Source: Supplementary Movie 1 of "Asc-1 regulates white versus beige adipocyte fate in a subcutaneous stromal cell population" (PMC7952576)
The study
The authors work with preadipocytes from the stromal vascular fraction of mouse subcutaneous fat, immortalised with SV40 large T, and test what the amino acid transporter Asc-1 (Slc7a10) does in these precursors, using stable knockdown by shRNA (shAsc-1).

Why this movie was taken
It follows living shAsc-1 cells, plated subconfluent, in regular growth medium plus 170 nM insulin; the usual induction mix (IBMX, dexamethasone, insulin) is not listed for this movie. One field, greyscale transmitted light, no fluorescent marker described. The control (scrambled shRNA) cells are not shown. Zeiss Cell Observer; imaging began 4 h after seeding, one picture every 10 min for about three days. The printed clock starts at 0 and appears to read 3 days 2 h 41 min at the end. Scale bar 100 µm. The file seems to repeat each picture about six times; black side bars are padding.

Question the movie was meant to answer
How do shAsc-1 preadipocytes behave over three days in growth medium with insulin, in number, shape and visible contents?

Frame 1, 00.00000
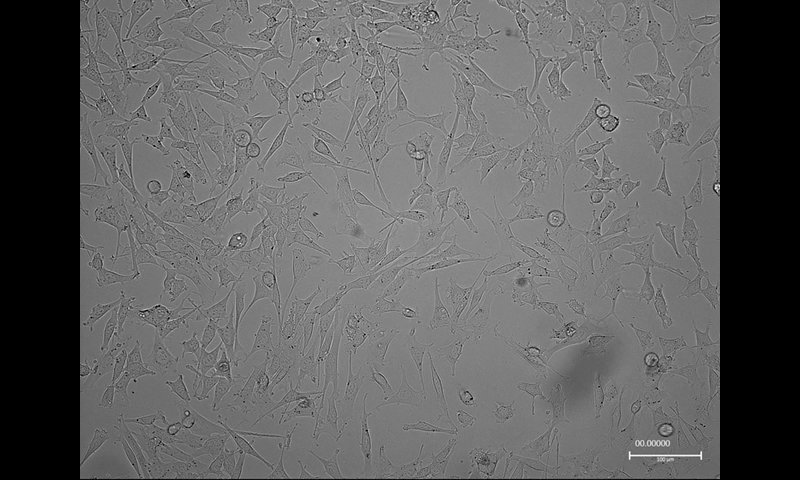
These are fat cell precursors, fibroblast-like cells that in subcutaneous fat divide as a reserve and, when instructed, become adipocytes. Differentiation normally needs cAMP and glucocorticoid signals, which raise C/EBPβ and C/EBPδ; these switch on PPARγ and C/EBPα, and the cell retracts, rounds up and fills with lipid droplets. Insulin supports this programme by driving glucose uptake and lipid synthesis, and at 170 nM it probably also engages IGF-1 receptors. Large T blocks p53 and Rb, so these cells should keep cycling. Asc-1 exchanges small neutral amino acids such as serine, alanine and glycine across the plasma membrane; here it is knocked down, and the movie asks whether cells given insulin without the usual inducers keep dividing, change shape or store fat. With no control shown, it cannot by itself assign any change to the loss of Asc-1.

About 4 h after seeding, most cells have attached and spread into flat spindles and stars whose thin processes touch neighbours, with bare substrate still between them. Scattered round, bright-edged cells may be in mitosis or not yet spread; one frame cannot tell. Some cells hold a few small dark granules, possibly vesicles or tiny droplets, but none shows the packed, refractile droplets of an adipocyte, so the population still looks undifferentiated.

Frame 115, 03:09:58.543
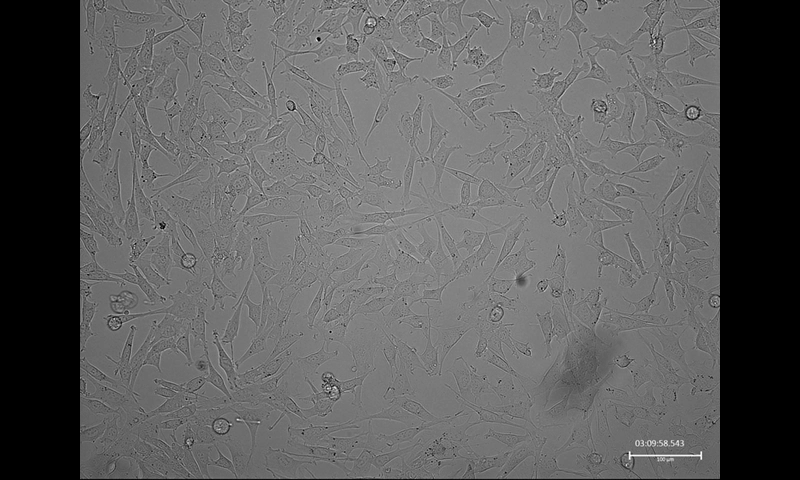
Over about three hours the precursors kept cycling and migrating, and nothing suggests they have begun to store fat. The rounded cells noted earlier are mostly transient, but the two touching pairs were not doing the same thing. At upper right the two cells flattened one after the other, with brief blebbing, and had joined the layer by about 40 min, as daughters do when they finish cytokinesis and re-adhere; late attachment would look similar. At upper left the partners were unequal and were not sisters: the smaller one split into two small round cells at about 30 min, which spread soon after, a clear division. Its larger neighbour turned lobed and bright, swelled again to a pale sphere near 1 h 40 min and broke into lobes by about 2 h 10 min. That slow course fits a failed or troubled mitosis, perhaps of a polyploid cell, or death.

New round cells have appeared elsewhere, so divisions seem asynchronous, as expected with large T blocking Rb and p53 and with serum and insulin probably supplying growth signals. Spindle cells shifted and exchanged neighbours, although bare gaps remain and any rise in number is still modest. Their dark granules stay sparse; three hours is too short to judge differentiation.

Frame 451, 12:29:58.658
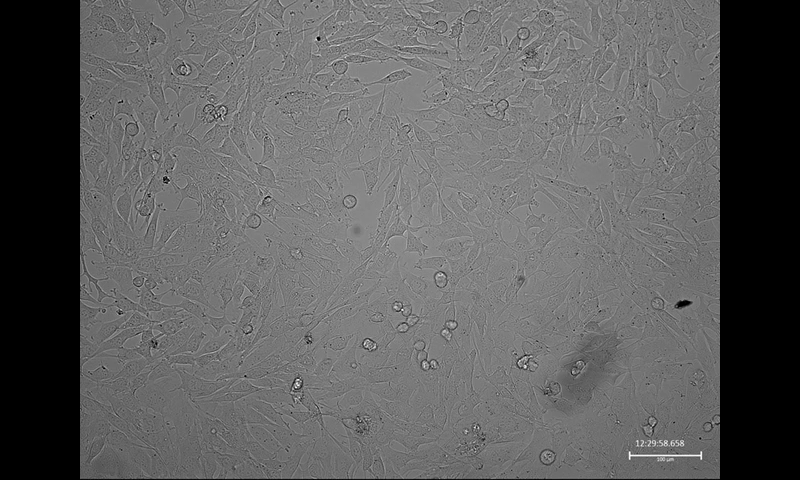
The precursors have kept multiplying and are closing the gaps towards a near-continuous sheet. Spindles pack together at lower left, sometimes lying parallel, while bare patches persist at upper centre and upper right. Large round cells keep appearing in new places, most gone by the next view about 1.5 h later, as expected for brief mitotic rounding. Below centre, at least five such cells each became a touching pair of smaller round cells between about 12:10 and 12:30, so the group there at the end is a burst of new daughters. These divisions go on as contacts increase, consistent with large T weakening the Rb-dependent brake on cell cycle entry.

Some cells probably die alongside this growth. The bright, lobed cluster toward the bottom, left of centre, contained both fates: a large round cell became two-lobed at about 3 h and spread into flat cells within 20 min, while the small dark body touching it stayed behind as a dark, granular clump for some eight hours. That remnant fits an apoptotic body, perhaps held or engulfed by a neighbour, better than a lipid-filled cell.

The sheet remains fibroblast-like, with no clear droplet accumulation, so insulin has so far accompanied growth rather than visible fat storage.

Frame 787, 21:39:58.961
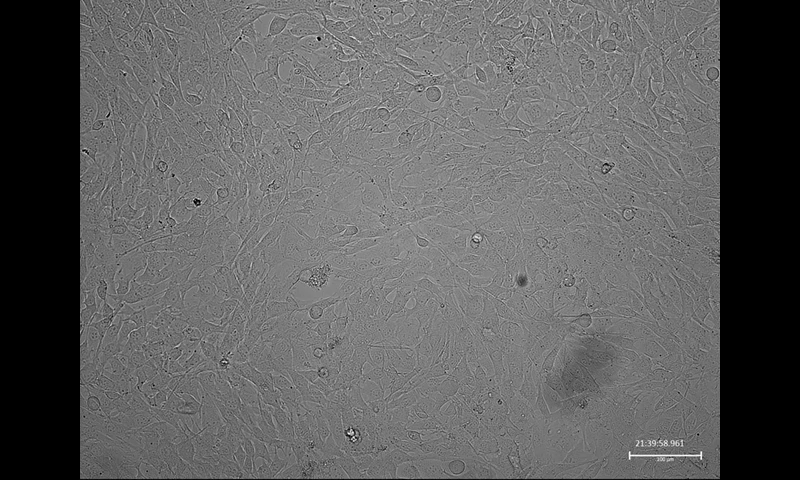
The precursors have filled nearly all the remaining space and now form an almost confluent sheet, with many spindles packed side by side and the bare patches at the top largely covered. They still move within it: a gap left of centre, present by about 15:00, was gone by about 17:10. Division continues despite crowding; a touching round pair at lower left at 15:30 had disappeared by the next view, and others appear elsewhere. That fits large T blunting contact inhibition, with insulin probably adding growth drive.

Most of the paired small round cells below centre lost their round shape within about 20 min, as daughters re-adhering to the sheet would, although a few may have floated off. A lobed bright body beside them flattened into a granular remnant over the next hour instead, as a dying cell might.

A granular clump has appeared beside a small gap left of centre within the last 1.5 h, too abruptly for lipid filling; dying cells or settled debris are likelier. Other cells show sparse granules and visible nuclei, so even near confluence, which often favours adipogenesis in preadipocyte cultures, no clear fat storage has begun.

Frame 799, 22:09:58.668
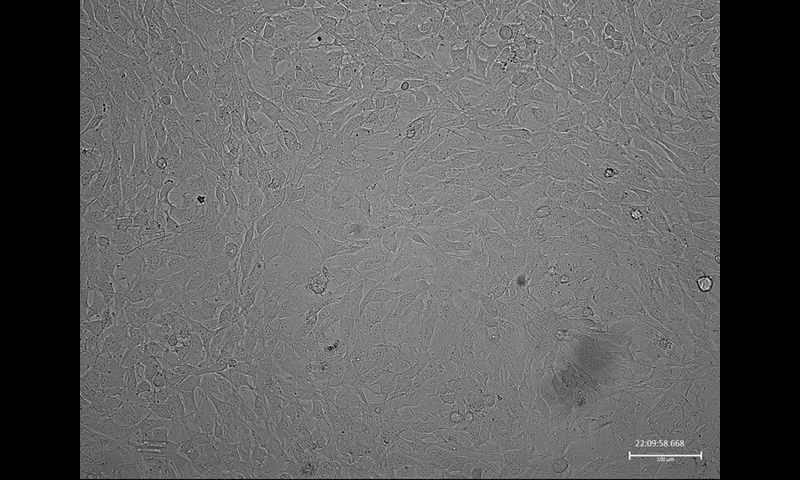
The precursors are still dividing inside the crowded sheet, and one division can now be followed almost from start to finish. A large round cell in the upper centre stayed round for at least 10 min, was replaced by two smaller touching round cells by 21:59, and neither stood out as round at 22:09. That is the order expected as the actomyosin ring splits the cell and the daughters re-adhere. It strengthens the earlier reading that brief rounding is mitosis, with large T keeping cells cycling despite contact.

A round cell at mid-right became irregular, then bright and granular, over the same half hour. This could be blebbing late in division or early apoptosis; whether it flattens should decide.

The granular clump left of centre persists while neighbours spread over the gap beside it, which fits dead material held on the sheet. The lobed cluster near the bottom vanished within 10 min, so it was probably loosely attached. Surrounding cells remain flat, with no visible fat storage.

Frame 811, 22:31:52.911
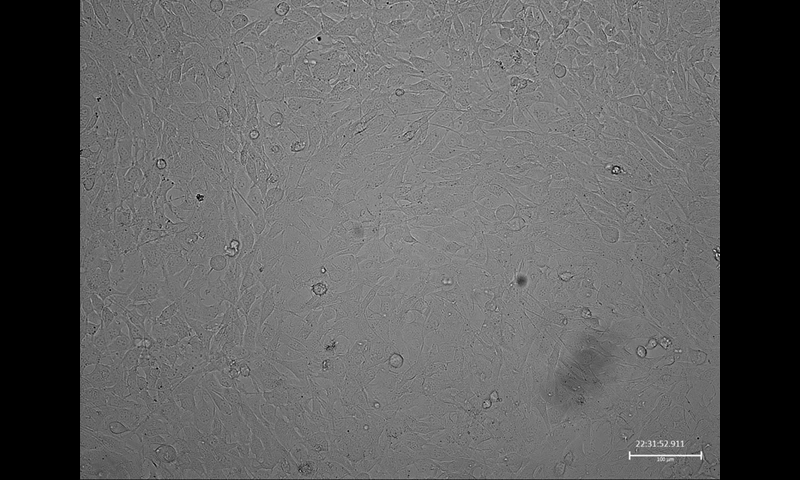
The precursors keep dividing within the crowded sheet. Near the bottom, the large round cell of 22:09 became a bright doublet by 22:21 and a paler pair by 22:31. At lower right, a large round cell present at 22:21 gave two smaller round cells ten minutes later, as expected when the actomyosin ring closes. Left of centre, a persistently round cell became a lobed doublet. Other cells have newly rounded, some still holding a thin tail, which suits early mitotic retraction, although disturbance could also cause it.

The bright, granular cell at mid-right became smaller and smoother and then was no longer distinct; re-spreading is likelier than apoptosis, but detachment remains possible. The granular clump left of centre tightened into a compact, rough-edged ball, as dying or dead cell material might.

The paler look of the whole sheet after 22:09 is probably a focus or medium change, not sudden cell flattening, and fat storage is still not visible.

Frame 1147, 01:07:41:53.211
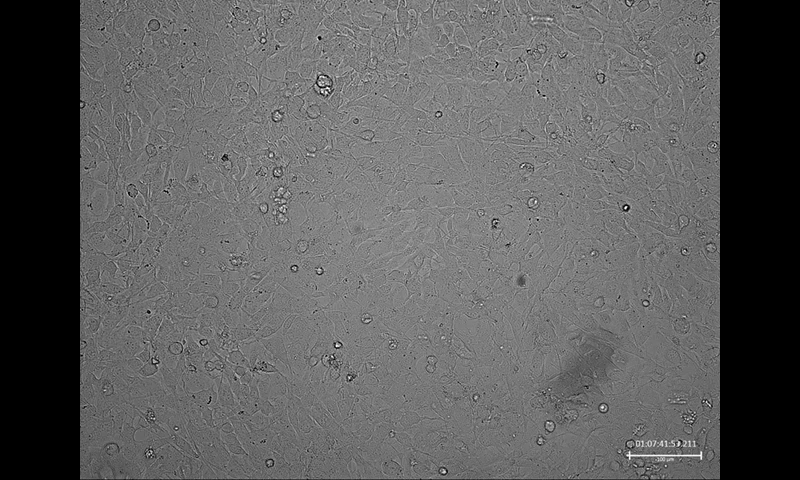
The shAsc-1 precursors now form a confluent sheet, and round or broken-up cells have become common on it. Few rounded cells stood out around 1 d 01:30, but from about 1 d 04:40 small, dense, bright-edged ones accumulated, many of them probably dying. Crowding, depleted medium or large T-driven replication stress could contribute; without the control, none of this can be assigned to Asc-1 loss.

The largest clusters have a different origin. At upper left-centre a broad flat cell drew in and was round by 1 d 04:21; it stayed about 31 µm across for nearly three hours, burst into some ten blebs at 07:21, and pulled together into a lobed pair by 07:41. Left of centre, a second large cell rounded up by 06:41 and blebbed at the same 07:21 step, giving the grape-like cluster there. Oversized cells that round from the sheet, wait and then bleb violently fit polyploid cells in a delayed mitosis, with p53 and Rb disabled by large T, leaving it by multipolar, failed or lethal division. Death from another cause remains possible, and neither sequence resembles lipid filling.

Attached cells remain flat; some carry dark granules, but none is packed with droplets.

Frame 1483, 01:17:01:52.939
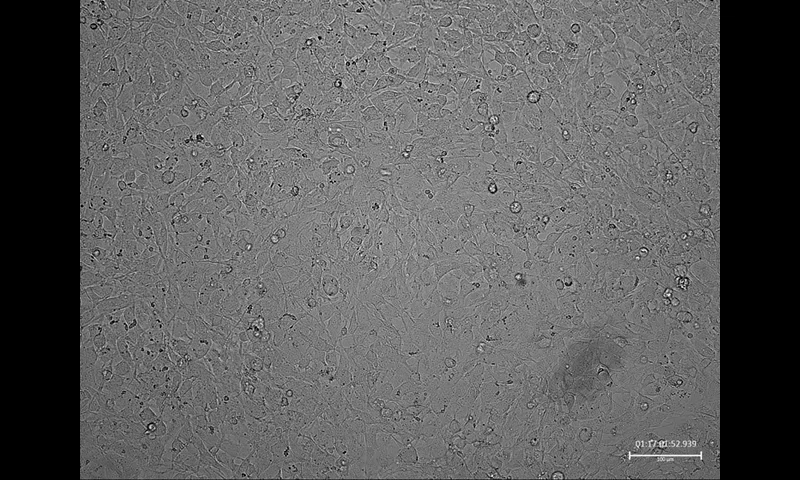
The shAsc-1 precursors now carry more dark granules, the first hint of changing contents across many attached cells. Specks thickened gradually from about 1 d 12:30, mostly in the left half and upper right, often as short rows or clumps along flat cells. Sharper focus may exaggerate this, but the continued build-up over about 4.5 h suggests a real increase. Early lipid droplets are possible, with insulin driving glucose uptake and lipogenesis in a crowded, probably slower-cycling sheet. Lysosomes or engulfed cell debris fit equally well, and no cell is yet packed with refractile droplets.

Loose and rounded cells stayed abundant until about 1 d 11:00, then thinned out. The grape-like cluster left of centre did not simply drift off: its lobes merged by about 08:01 and low, angular shapes with short processes lay there by 08:21. A large cell re-spreading after a blebbing mitotic exit would look like this, although collapse of a dead cell cannot be excluded. A lobed clump near the right edge persisted for over four hours, as an attached apoptotic remnant might. Large round cells still appear, so some division probably continues as the sheet packs tighter.

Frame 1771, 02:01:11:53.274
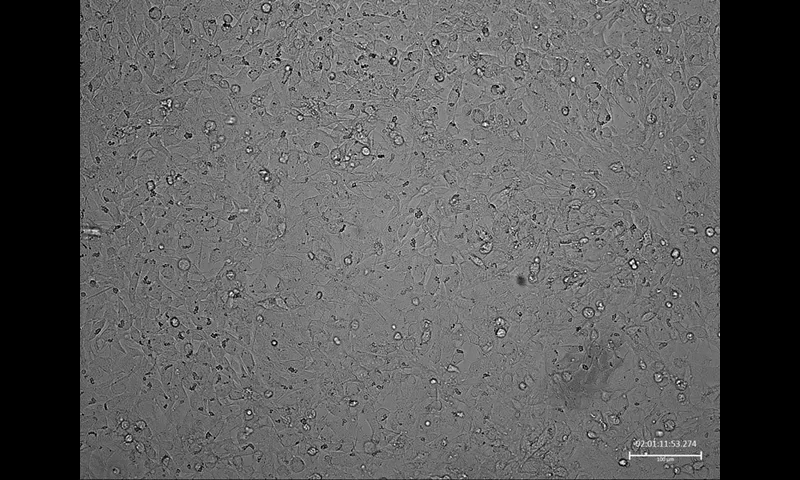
The shAsc-1 precursors keep gaining dark contents, and the change now reaches cells in the middle and right of the sheet that were fairly clear before. The granules thickened mainly between about 1 d 18:30 and 1 d 22:30, then stayed roughly level, many sitting as compact rosettes or short rows in flat cells. That persistence makes a focus effect alone less likely. Clustered early lipid droplets, built with insulin-driven glucose uptake and lipogenesis, remain plausible, but lysosomes or engulfed debris would look similar without a lipid stain. The carrying cells have not rounded up or filled with large droplets, so adipocyte conversion is not established.

Rounded and bright, lobed cells became more frequent again from about 1 d 23:40, so turnover seems to come in waves. A touching round pair in the upper centre at 1 d 18:31 had been a crumpled, bright mass shortly before, crumpled again within about 10 min, and then came apart into bodies that were still round around 19:11. Blebbing or fragmentation fits that course better than an ordinary division. The lobed clump near the right edge was gone by 1 d 19:51, probably shed or broken up.

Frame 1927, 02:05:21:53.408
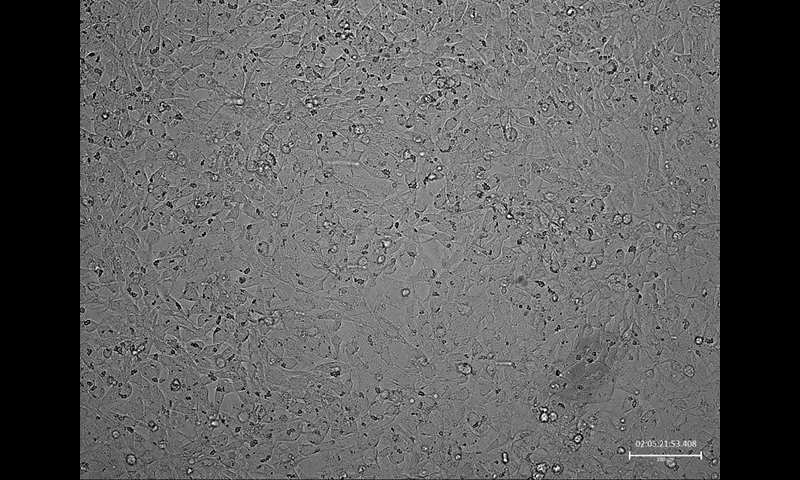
The shAsc-1 precursors are still loading their cytoplasm with dark granules, so the plateau noted earlier was only a pause. Over these four hours compact clumps became darker and more common, especially at upper centre and through the left half, while the lower centre stayed comparatively sparse. That uneven spread suggests cells accumulate at different rates, perhaps with local crowding or initial commitment. Growing clusters in attached, still-spread cells fit small lipid droplets filling under insulin-driven lipogenesis, and the steady build-up makes debris uptake alone less likely, though lysosomes or autophagic vacuoles remain possible. No cell has clearly rounded into a droplet-packed adipocyte.

The sheet also keeps rearranging, with small gaps opening between cells at upper and lower centre, probably from migration, retraction or cell loss. Right of centre, a cell that rounded up to about 24 µm by 2 d 03:11 became lobed at 03:21 and then a touching pair of smaller spheres until about 04:21; by 04:31 a broad, lobed patch lay there, flattening. Rounding, blebbing, a pair and re-spreading fit a division, complete or failed, better than dying cells drifting off, although death is not excluded.

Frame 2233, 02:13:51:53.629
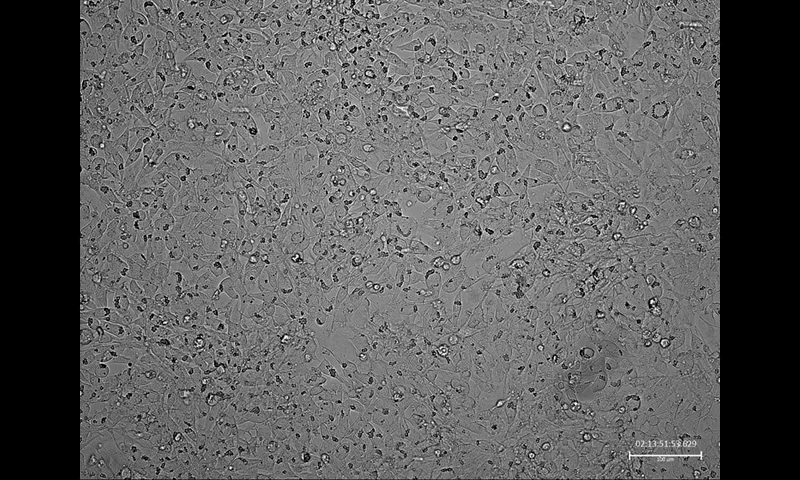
The shAsc-1 precursors keep building up dark contents, and the granules are now taking on a more ordered arrangement. Over these eight and a half hours the clumps thickened gradually and spread into the central cells, and also partly into the lower centre, which had lagged. Many are now curved rows or crescents, apparently against a nucleus, and one large cell at upper right has a beaded ring around a clear centre. Early lipid droplets often gather near the nucleus, close to the ER that makes triglyceride, so insulin-driven lipogenesis gains some support. Lysosomes cluster there too, so a lipid stain is still needed. Most carriers remain flat and angular, short of droplet-packed adipocytes.

Turnover continues in local bursts: bright, rounded cells lined up across the centre at 2 d 08:21 and had mostly dispersed by 09:41, and others gathered at lower left around 11:11, then thinned. Loose, dying cells fit this best, though some may be mitotic. Small gaps persist in the sheet, so any continuing division is not sealing it completely.

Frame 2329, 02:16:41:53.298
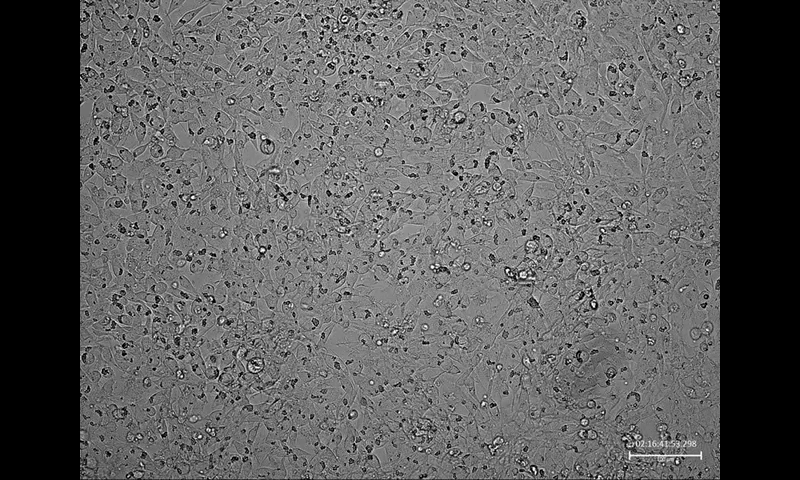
The shAsc-1 precursors can divide while carrying dark contents, and the beaded-ring cell at upper right shows it. The cell rounded up with its granules still ringing a clear centre by 2 d 14:11, was pinched in two by 14:31, and by 14:51 had become two separate, spreading cells, each holding part of the granules. The ring was therefore granules pushed around the nucleus and then the spindle region, and the contents were inherited by both daughters. In other work, differentiated 3T3-L1 cells containing lipid droplets were also filmed dividing (PMC5407891). Here large T probably helps by lifting the cell cycle exit that normally goes with fat storage.

Across the sheet the contents rose by about a tenth over these three hours, and rosettes and crescents stay in flat, angular cells while bright cells come and go around them. The granules thus belong to the attached cells, as early droplets or lysosomes would, rather than being settled debris.

Loosely attached cells keep turning over. A lobed cluster left of centre grew conspicuous by 14:51 and had flattened and broken up by 16:11, as dying cells might. Large round cells newly visible at left and lower left could be mitotic or swollen. Small gaps still shift as neighbours move, so the sheet remains mobile.

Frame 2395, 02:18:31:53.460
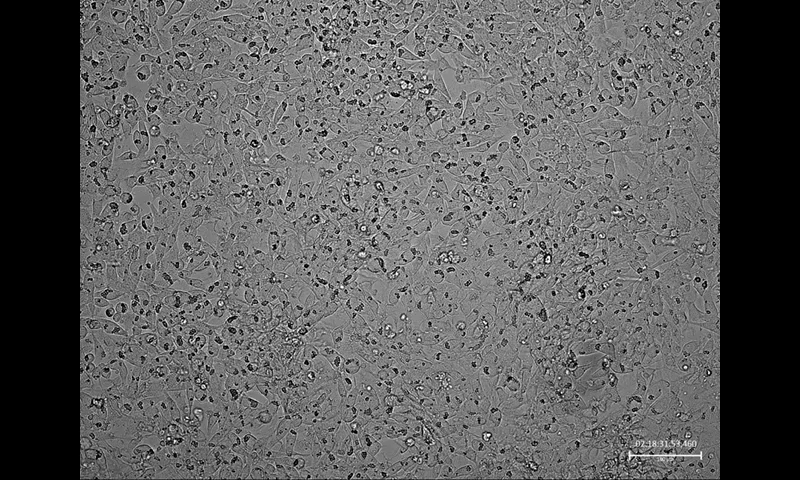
The shAsc-1 precursors are losing swollen cells from the sheet, which settles part of an earlier question. The large round cells at left and lower left did not divide cleanly. Both had become lobed, granular clusters by about 17:01, and the lower-left one faded over the next 50 min. A round cell at upper centre broke up similarly. This fits dying cells collapsing into fragments better than the mitosis I left open, though failed division could lead there too.

Just below centre, bright round cells remain clustered around dark material for the whole interval, as dead cells stuck to the sheet would. The gap at upper centre also keeps changing shape, so neighbours remain motile without sealing it.

Attached cells keep adding to their dark rosettes and crescents: over these two hours the area the clumps cover rose by roughly 8% and separate clumps became more numerous, which continues the earlier trend and is unlikely to be focus alone. Insulin-supported lipid droplets remain plausible, as do lysosomes. The carriers are still mostly flat and angular, so conversion to mature adipocytes is not shown.

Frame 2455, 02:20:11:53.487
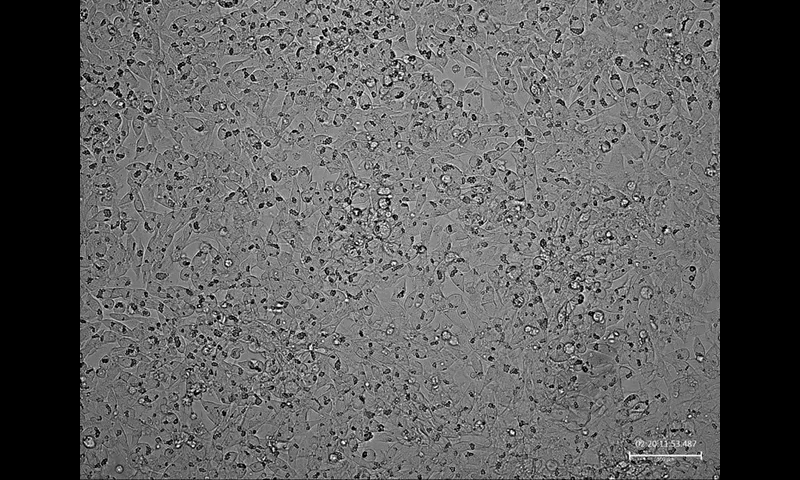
The shAsc-1 precursors are still dividing while dying cells probably gather on the sheet. At the upper-centre gap, an elongated cell carrying a row of dark granules drew in from about 19:01 and was round by 19:21, its granules in a crescent and a small round body lying against it, as it had since about 18:41. At 19:41 the cell split in two. One daughter, holding most of the granules, settled into the sheet above; the other, almost clear, stood beside the small body at 19:51 and was drawn out to points by 20:11. So cells that carry dark contents still complete mitosis this late, and can share those contents unequally. Large T overriding the Rb brake fits this, and turnover is not death alone.

Left of centre, bright, granular cells accumulated from about 19:00 into a persistent, swollen group, while the upper-centre cluster tightened by 19:21 and remained. Several large, round cells with granular interiors also now stand out at lower right. Dying cells trapped on the sheet fit best, though some may be stalled in mitosis.

Across the sheet the dark rosettes and crescents gained a little more over this interval; droplets and lysosomes remain unresolved, and no droplet-packed adipocyte is evident.

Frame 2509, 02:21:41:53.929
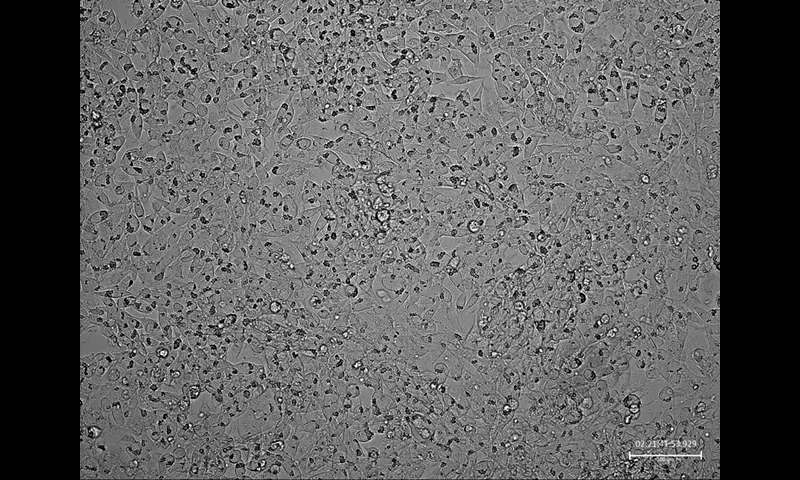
The shAsc-1 precursors continue to re-spread after the division noted last time while swollen cells nearby collapse. In the upper-centre gap, the pointed daughter stretched into a long spindle by about 20:50, with one or two dark granules inside, so it is viable and rebuilding its adhesions and actin. The small round body next to it, which was there before that division, stayed round until at least 21:21; by about 21:31 a second rounded cell lay against it and by 21:41 one angular, granular shape occupied the spot. A neighbour reaching or engulfing an inert body would explain this, but the body may also have spread itself.

Left of centre, one large round cell swelled until about 20:51, shrank within some 20 min into a lobed clump, and ended as a small, dense-edged body. That sequence fits death better than stalled mitosis. At lower right, a rounded cell became a lobed stack by 21:41, where death or failed division could apply. Another cell just right of centre has stayed round for about 50 min, so its fate is open. Several other bright cells at lower right are gone, probably shed or moved.

Attached cells again gained slightly in dark contents, continuing a slow build-up that still needs a lipid stain.

